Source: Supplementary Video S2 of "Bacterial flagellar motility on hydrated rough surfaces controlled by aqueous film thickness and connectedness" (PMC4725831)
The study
The authors place bacteria on a porous ceramic disc that mimics the surface of unsaturated soil. They set how wet it is by changing the suction (matric potential) through a liquid reservoir, and examine how the water film on the surface relates to the swimming of single cells.

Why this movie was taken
It is the recording at a matric potential of 0 kPa (no suction, water-saturated) on a 'smooth' ceramic, ground with a polishing disc but still porous; a companion movie uses –2 kPa. The cells are Pseudomonas protegens CHA0, a rod-shaped soil bacterium with polar flagella, stained with the fluorescent dye Syto9 (shown blue-green), which marks the bacteria and does not report motility. Single panel, epifluorescence, 10× objective, 100 ms exposure. The series is 36 pictures over 10 s, about 0.29 s apart; the file has 300 frames, so many repeat. The clock is at bottom left; the scale bar at bottom right appears to read 75 µm.

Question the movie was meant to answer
Do individual bacteria move on the porous surface at this hydration, and if so how many, along what paths and how far?

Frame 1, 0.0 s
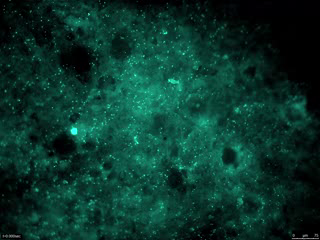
Pseudomonas protegens cells are sitting on a wet, porous mineral surface that stands in for soil, and this frame shows how they are distributed before any movement can be judged. Each rod, a few micrometres long at most, carries polar flagella. In pseudomonads generally, ion-driven motors rotate these and push the cell at tens of micrometres per second in open water. On a surface, swimming also depends on the liquid film: as suction drains it, drag from the wall rises and capillary forces can pin a cell against the solid. At 0 kPa the pores should be filled and the film at its thickest, so this is the condition most permissive for swimming.

Syto9 shows many hundreds of point-like cells, mostly single, with some brighter clusters that are probably aggregates. The haze between them probably combines out-of-focus cells with dye held by the ceramic. Dark patches tens of micrometres across are probably pits or pore mouths; the empty upper right corner could be lower-lying, out of focus or poorly lit, so it need not lack bacteria.

One frame cannot separate swimmers from attached cells. A swimmer at 20 µm/s would shift about 6 µm between pictures, well beyond Brownian jiggling.

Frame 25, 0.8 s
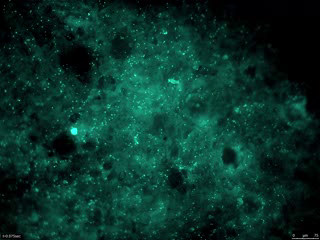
A minority of P. protegens cells is already swimming across the wet ceramic, among a large majority that stays put. By 0.875 s on the clock, two single cells in the sparsely populated dark area beyond the largest pit have each moved about 17 µm, close to 20 µm/s. A third, near the hollow that holds a blurred spot, has gone about 11 µm. A free but non-swimming cell would diffuse only about 1 µm in this time, and the three head different ways past unmoving neighbours, so neither Brownian motion nor a current in the film explains them. Flagellar rotation is the likely drive, although the flagella themselves cannot be seen.

Most sharp cells and the aggregates keep their arrangement. They are probably attached by their envelope or adhesins, or lodged in the roughness, since with no suction strong capillary pinning is less likely. Stillness does not show that they lack working motors. Full hydration thus permits swimming here without setting the whole population in motion.

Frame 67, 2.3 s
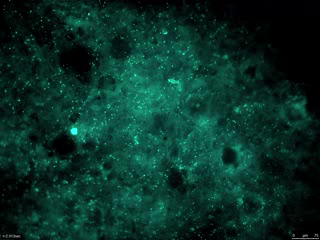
The P. protegens swimmers now steer and reverse rather than run straight. About a dozen cells travel at least 9 µm between 0.9 s and 2.31 s on the clock. In the dark area beyond the largest pit, one cell runs on for about 20 µm and halts against a bright cluster. The other stops near a resident cell at about 1.6 s and backs away by roughly 17 µm. In the related soil bacterium P. putida, stops and reversals come from changes in motor activity that rearrange the polar flagella, and cells often leave mechanical traps by reversing [PMC12205082]. Something similar probably lets these cells escape dead ends in the ceramic, though the frames cannot show which flagellar change occurs.

Near the hollow with the blurred spot, one swimmer advances another 15 µm and a second about 10 µm along a different heading. Their neighbours hold still and share no drift, which again argues against a current. The resident cells could be attached or merely confined, because a free, non-swimming cell would have diffused only 2–3 µm since the start.

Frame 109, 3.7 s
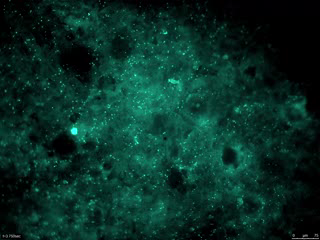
A P. protegens cell frees itself by turning back: the swimmer that had halted against the bright cluster stays there about 0.6 s, then retraces roughly 20 µm of its route by 3.5 s. This run, pause and reversal fits a polarly flagellated cell that meets an obstacle and switches direction, although the motor switch is inferred.

Other swimmers seem to follow the relief of the ceramic. The fastest covers about 22 µm to reach the near edge of the hollow with the blurred spot. A second moves about 16 µm up toward that hollow's rim. In a small hollow beside the largest pit, two cells climb one behind the other along nearly the same route, the leader reaching the rim by 3.75 s on the clock. Such shared routes probably reflect grooves or walls that guide swimmers, although hydrodynamic attraction to surfaces could also hold them there.

Most sharp cells and aggregates remain in place. Free, non-swimming cells would each have diffused roughly 2–3 µm in independent directions, which I do not see, so attachment or tight confinement of this resident majority gains support.

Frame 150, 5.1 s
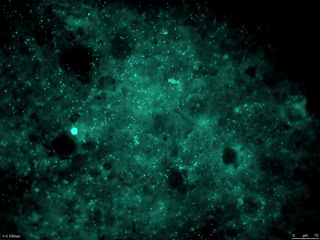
Swimming P. protegens cells meet the resident population, and one of them stops there. A cell that has skirted the edge of a dim hollow at several µm/s reaches a bright resident at about 4.6 s and stays beside it through 5.19 s on the clock. This could be the first step of surface attachment, or a pause in a crevice, and so short a stop cannot tell them apart.

Movement can also start locally. Some distance from the nearest pit, a bright cell that had kept its place since the start shifts about 9 µm to join a neighbour between 3.5 and 4.9 s. Stillness for several seconds therefore does not mean that a cell is permanently fixed.

The fastest swimmer enters the hollow and passes beneath the blurred spot, about 14 µm further on. A slower one rounds a tiny dark pore. In the dark area beyond the largest pit, the two swimmers converge at about 4.6 s and their identities can no longer be separated with confidence. Most other sharp cells hold their arrangement.

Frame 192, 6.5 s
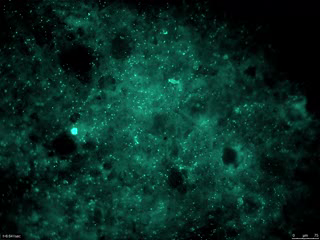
Two P. protegens swimmers settle beside resident cells. In the dark area beyond the largest pit, the pair that converged earlier has separated again. One comes to rest against a bright resident at about 5.8 s, and the other slows and touches a second resident by about 6.64 s on the clock. Each ends as part of a close doublet. Contact may slow a swimmer mechanically, or it may adhere to the cell, to matrix around it or to the same crevice; Syto9 marks cells only and cannot show which.

Elsewhere swimming continues. The fastest cell travels about 23 µm through the hollow and past its blurred spot, which stays put and is probably a cell or small cluster lying deeper. The slower swimmer beyond the tiny dark pore gains about 14 µm. Because some cells stop while others keep moving in the same seconds, the stops are local and need no general loss of water or motor power.

The sharp resident cells and aggregates otherwise keep their spacing, although free, non-swimming cells would typically have diffused about 2–3 µm since the start.

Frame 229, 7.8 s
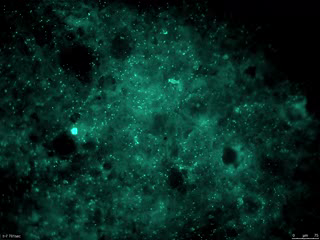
The newly stopped P. protegens cells stay beside their residents through about 7.79 s on the clock, so their arrests last more than a single picture. The doublets in the dark area beyond the largest pit and the one at the edge of the dim hollow all persist, which favours adhesion or trapping over a brief flagellar stop, although a later departure remains possible.

Swimming goes on more quietly in this shorter interval: about four cells travel at least 9 µm. The fastest gains about 11 µm across the far part of the hollow with the blurred spot, and the slower one behind it also gains about 11 µm. The route crosses this shallow, dim hollow, so a depression need not stop a swimmer when the pores are full of water.

I can follow no cell across the largest, darkest pits. Swimmers may avoid them by staying close to walls, or may dip below focus and become too dim to follow. The large resident population otherwise keeps its arrangement.

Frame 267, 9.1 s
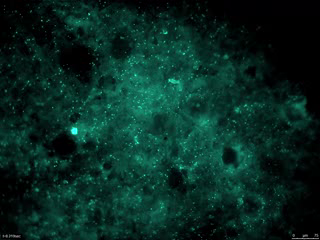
The fastest P. protegens swimmer leaves the hollow on its far side, moving about 22 µm by about 9.22 s on the clock. Behind it, the slower cell that rounded the tiny dark pore gains about 17 µm and heads for the place where the faster one began. Two cells using successive parts of one curved route suggest a physical corridor, such as a groove or a continuous deep part of the film, though two cells cannot establish this.

The follower from the small hollow beside the largest pit has also climbed out and gained about 13 µm among the bright resident cells. These swimmers move in different directions, so no single current or attractant gradient is needed to explain them.

The cells that stopped earlier remain with their residents, and most sharp cells still hold their places. After 9 s, free, non-swimming cells would have spread by about 3 µm, so attachment or tight confinement remains the best reading for that majority. Swimmers that rise out of focus in a thick film would be missed, so the motile fraction followed here is probably a lower limit.

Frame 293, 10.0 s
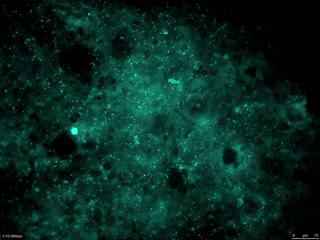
P. protegens ends the recording as a mixed population: most cells resident, a small minority motile or newly stopped. The fastest swimmer gains about 19 µm in the last interval and finishes, at about 10.09 s on the clock, some 120 µm from where it began. Its curved route measures roughly 130 µm, a mean near 13 µm/s as seen in projection. The slower cell behind it ends about 6 µm from that swimmer's starting place, having covered about 80 µm at a mean of 8 µm/s. The cells that docked beside residents are still there.

About two dozen cells could be followed over 15 µm or more, and ten over 30 µm, far beyond the 3–4 µm expected from free diffusion. They amount to a few per cent of the bright points, a lower limit because haze, crowding and depth hide others. The sharp resident cells stay within about 0.5 µm, which makes attachment or tight lodging likely. Saturation thus allows long swims on this surface, while attachment, crevices or each cell's motor state probably decide which cells make them.

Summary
*Pseudomonas protegens* swims by rotating polar flagella, but a cell on wet ceramic can also stick by its envelope or adhesins, or lodge in surface roughness. The liquid film sets how much room a swimmer has. At 0 kPa it should be thick, so capillary pinning is probably weak.

At 0.0 s, many hundreds of Syto9-stained cells lie singly or in clusters between dark pits. Most hold their places for 10 s, but a minority swims throughout, on curved and sometimes reversing paths in different directions. Between 0.9 and 3.5 s one cell runs into a bright cluster, pauses about 0.6 s and retraces its route. From about 4.6 to 6.6 s three swimmers stop beside resident cells and stay there. From 3.7 to 9.2 s the fastest swimmer crosses a dim hollow and leaves on the far side.

Sharp residents stay within about 0.5 µm, although free, non-swimming cells should have diffused 3–4 µm. This favours attachment or tight confinement. At least one bright resident nevertheless shifted about 9 µm after 3.5 s of stillness.

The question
Yes, individual bacteria move at this hydration. About two dozen cells can be followed over 15 µm or more and ten over 30 µm, a few per cent of nearly a thousand bright points. The longest swim ends about 120 µm from its start along a route of roughly 130 µm, at a mean near 13 µm/s. Others that moved throughout average about 5–9 µm/s. Their scattered directions among unmoving neighbours argue against flow, and their distances against diffusion. Flagellar propulsion is inferred, since no flagella or non-motile mutant are shown.

In the companion movie at –2 kPa, the same measure finds only two cells reaching 15 µm and one reaching 30 µm, with a similar number of bright points. That supports drainage restricting swimming, but one field at each potential cannot separate film thickness from local differences in cells or surface. Counts are lower limits, because haze, crowding, depth and compression hide faint cells.

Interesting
1. Some swimmers share routes. Two climb out of a small hollow one behind the other, and a slower cell ends about 6 µm from where the fastest began. Grooves or deeper film may guide them. I am sure of the paths, unsure of the cause. Test: map surface height and film thickness on the same field, and compare many paths with random ones.

2. Three swimmers stop beside resident cells and remain for the last 3–5 s. They may adhere to cells or matrix, or meet the same crevice. I am sure of the stops, unsure of adhesion. Test: adhesin and flagellar mutants, with longer recordings to time departures.

3. The haze between cells dims by about a quarter over 10 s, while the contrast of sharp cells falls only about 6%, so loss of focus is unlikely. Syto9 in the ceramic or in deeper cells is probably bleaching; the –2 kPa movie dims similarly. I am sure of the dimming on the displayed scale, less of its cause. Test: measure raw intensity in cells, haze and dyed, cell-free ceramic, with and without a dark pause.

